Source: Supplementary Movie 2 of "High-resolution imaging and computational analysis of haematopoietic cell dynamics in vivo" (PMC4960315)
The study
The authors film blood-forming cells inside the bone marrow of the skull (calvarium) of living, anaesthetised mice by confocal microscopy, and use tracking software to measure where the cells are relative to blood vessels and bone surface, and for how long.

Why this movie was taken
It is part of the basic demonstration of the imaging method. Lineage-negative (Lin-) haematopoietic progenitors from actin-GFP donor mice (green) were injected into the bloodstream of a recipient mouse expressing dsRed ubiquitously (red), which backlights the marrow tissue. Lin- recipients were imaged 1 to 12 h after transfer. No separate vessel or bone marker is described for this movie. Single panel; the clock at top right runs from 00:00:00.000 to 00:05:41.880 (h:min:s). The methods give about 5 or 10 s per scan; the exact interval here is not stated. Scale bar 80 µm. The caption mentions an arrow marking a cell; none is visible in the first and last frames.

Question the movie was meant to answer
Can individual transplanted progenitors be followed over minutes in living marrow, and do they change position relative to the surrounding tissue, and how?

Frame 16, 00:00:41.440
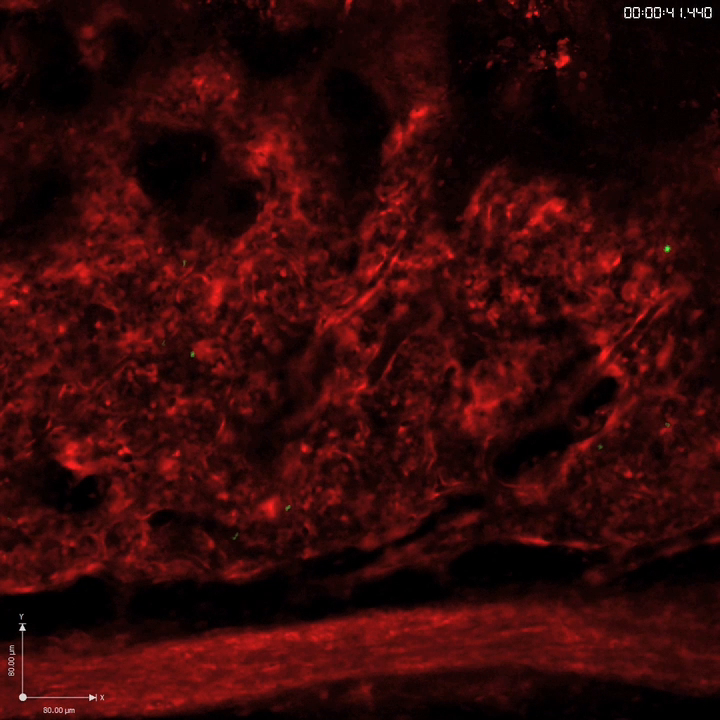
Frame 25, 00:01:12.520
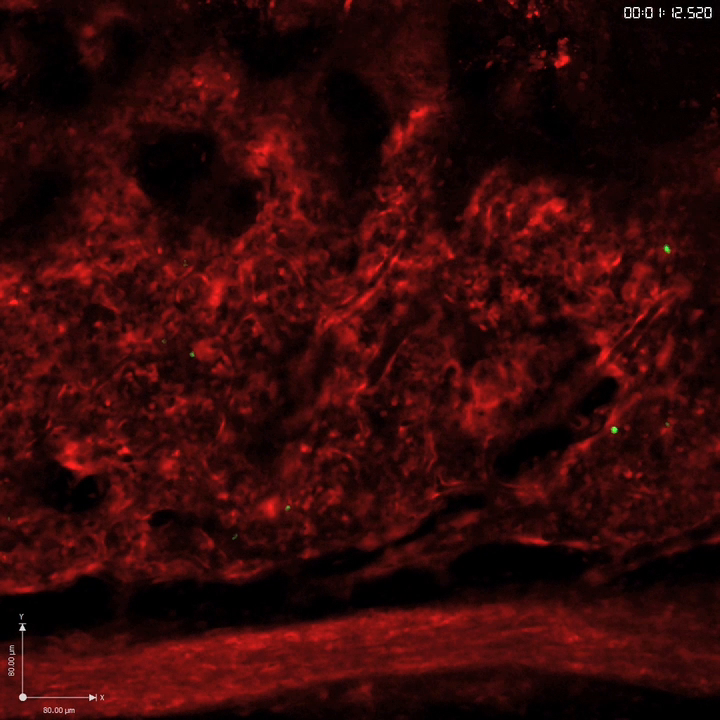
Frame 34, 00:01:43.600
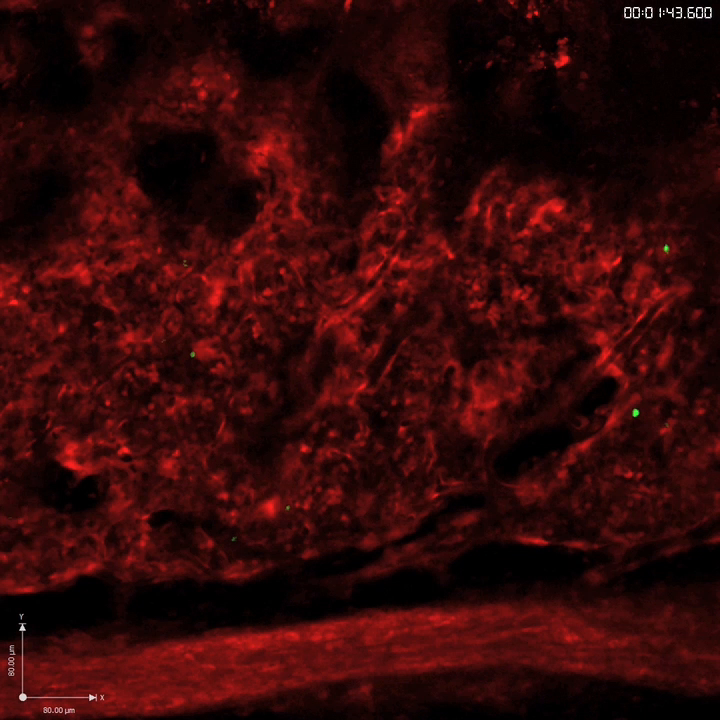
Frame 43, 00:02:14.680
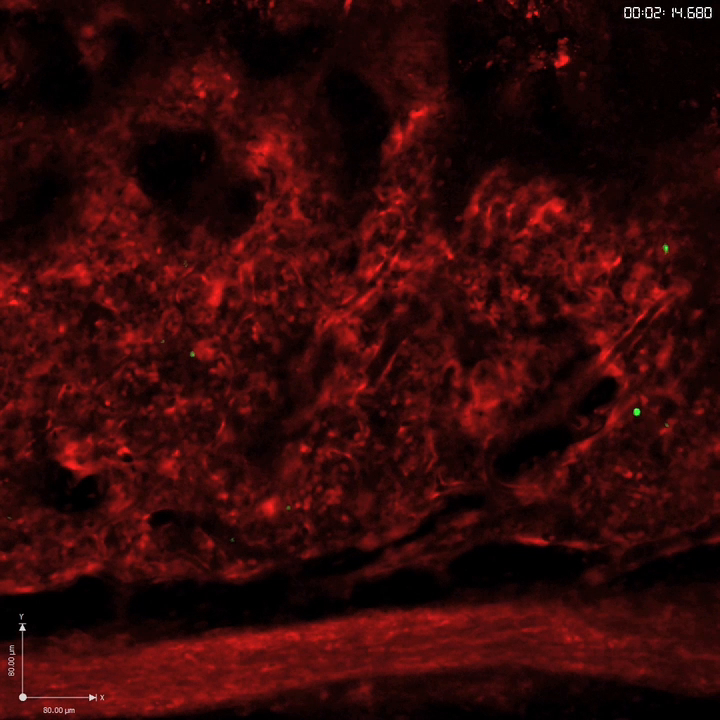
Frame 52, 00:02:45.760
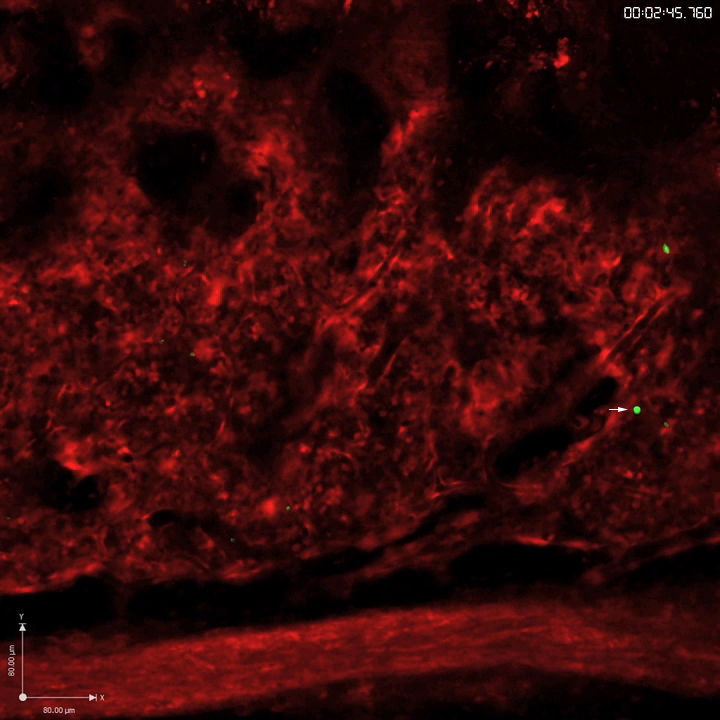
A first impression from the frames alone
Progenitor switches from about 1 µm/s travel to a near-complete hold within one scan, while host cells still come and go in the corridor. Seen: the cell returns to focus about 20 µm beyond its faint remnant at 1:12, advances in uneven steps averaging about 1 µm/s to 1:43, then shifts only about 2 µm in the next 31 s. Host tissue and the second donor cell stay aligned. dsRed-bright host cells still appear and vanish nearby, so a general stop of flow is a weaker explanation. Established: typical leukocyte crawling is several times slower than this travel, while rolling in larger venules and free flow are much faster. Inference: this may be an intermediate, strongly restrained mode, such as stop-and-go rolling or squeezing through a narrow sinusoid, ending in integrin-mediated arrest. It may be a homing arrest caught as it happens hours after transfer.

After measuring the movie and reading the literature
Transplanted blood progenitor moves fast, then nearly stops
In living mouse skull marrow, one transplanted blood progenitor covers about 50 µm in 41 seconds along the edge of a bright strand and then drops to about one twentieth of that speed, an event the authors themselves caption as rolling along a vessel followed by migration in the tissue.

What cannot be tested comes first. This movie has no vessel label, no depth series and one scan per 10.36 s, and it shows one cell. Whether the cell is inside a vessel, rolls, or is held by adhesion molecules is therefore inference.

Blood progenitors injected into a vein must slow down in marrow vessels before they can leave them. The first reader saw one green donor cell travel at about 1 µm/s beside a bright strand and then almost stop. For that 1 cell the change of speed is real. It creeps and dims, makes steps of 20.7, 12.7, 6.0 and 11.3 µm, and then moves only 1.6 µm in 31 s; tissue drift is 0.4 pixel or less. The dim remnant vanishes as the bright cell appears, which suggests but does not prove one cell. The sequence is slow, fast, slow. The hold is a creep of about 3 µm/min with a 4 µm step at the end, so it is not a firm arrest.

The setting leans towards a vessel edge, less strongly than I first thought. The path has more host-cell turnover than all but 0.45% of random paths. The apparent sharp edge beside the strand is ordinary in raw units, and no narrow channel is resolved. Turnover beside the cell continued for at least 72 s after it slowed, which argues against a sudden stop of flow, but it fell from 5.5 to 3.1 later. A side branch also quietened, before the stop. A local plug stays possible.

No sustained burst like this occurred in 3 testable movies, 74 tracks, mostly in Movie 3. One Movie 3 cell made a single 11.3 µm hop between slow phases. A brief 1 µm/s step is thus not unique to this cell, and fast movement outside vessels becomes a little more likely.

The paper already reports the event: rolling along endothelium until 02:04, then migrating in the stroma, with start and end in Fig. 1d. Its average speeds in tissue and vessel bracket the burst. What remains is a step-by-step record, a slowdown about 20-30 s earlier than the caption's change, and a doubt: no wall crossing is visible, so crawling inside the vessel fits as well as crawling in the stroma. I give the inside reading 25%. Slow movement and settling of such cells are described elsewhere. This refines a captioned example and is not a new finding.

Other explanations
These overlap and do not sum to 100%.
1. Authors' reading, rolling until 2:04 then migration in the stroma: about 25% as stated. For: 3 µm/min is plausible crawling. Against: the slowdown is at 1:44, and no wall crossing is visible. Crawling on the luminal wall fits equally well, and neither can be tested without a vessel label.
2. Local plug or falling flow: about 15%. For: a side branch fell to 0.53 of its early activity (post hoc, lowest 3.3% of 30 tiles), and turnover around the cell fell from 5.5 to 3.1 late in the hold. Against: the side-branch fall starts at 73-83 s, before the stop, and turnover around the cell did not fall in the first 72 s of the hold.
3. Fast movement outside vessels: about 15%, raised from 8%. For: the Movie 3 hop of 11.3 µm in one scan (1.1 µm/s), with slow phases before and after. Against: that was one step; here there are four in a row totalling 51 µm, and 0 of 74 tracks elsewhere match that.
4. Two cells at 1:02-1:12: about 10%. It would remove only the 21 µm step; about 30 µm in 31 s and the slowdown remain.
5. Drift or duplicated frames: under 2%.

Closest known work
Nearest: PMC4960315 (the source, opened). Same cell and the same two-phase account. Left as new: only step sizes, an earlier slowdown (1:44), the residual creep, and a doubt about "stroma".
PMC9346000 (passages read): neonatal HSCs at about 1.5 µm/min, some in vessels and much slower than flow, settling on vessel walls; differs in tibia, endogenous cells and slower speed.
PMC4649139 (passages read): transplanted human and mouse HSPCs in calvaria from 16 h, motility falling over days as cells lodge; differs in timescale.
PMC7311390 (passages read): the searched words matched only its reference list, which includes Mazo 1998 on progenitor rolling in marrow microvessels. Mazo 1998 was not opened (the id tried in a check was not available; a search in a check did not find it), so it is a lead by title only.
PMC6677815 and PMC3703413: opened, no relevant rolling passage found.

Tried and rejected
Drift and duplicated frames: rejected. Sharp traffic edge under the path: fails in raw units (1.22-fold, 18% of random paths); only the high activity on the path holds. General stop of flow at the moment of slowing: not supported; later quietening near the cell is seen and unexplained. Side-branch plug: post hoc and starting too early. Repeats: 67 tracks of at least 8 scans in Movie 3, 4 in Movie 6, 3 in Movie 7; largest net 4-step displacements 17.3, 1.7 and 3.4 µm against 31.3 µm here with the same code. Six Movie 3 candidates viewed: one clear hopping cell; the rest looked like shape change, clusters or dim objects. Its steps around the hop were 4.5, 11.3, 2.2 and 1.5 µm. The 15 µm linking gate misses larger steps, including the 21 µm one here. Tracks are not all distinct cells. Movie 1: tracker failed.

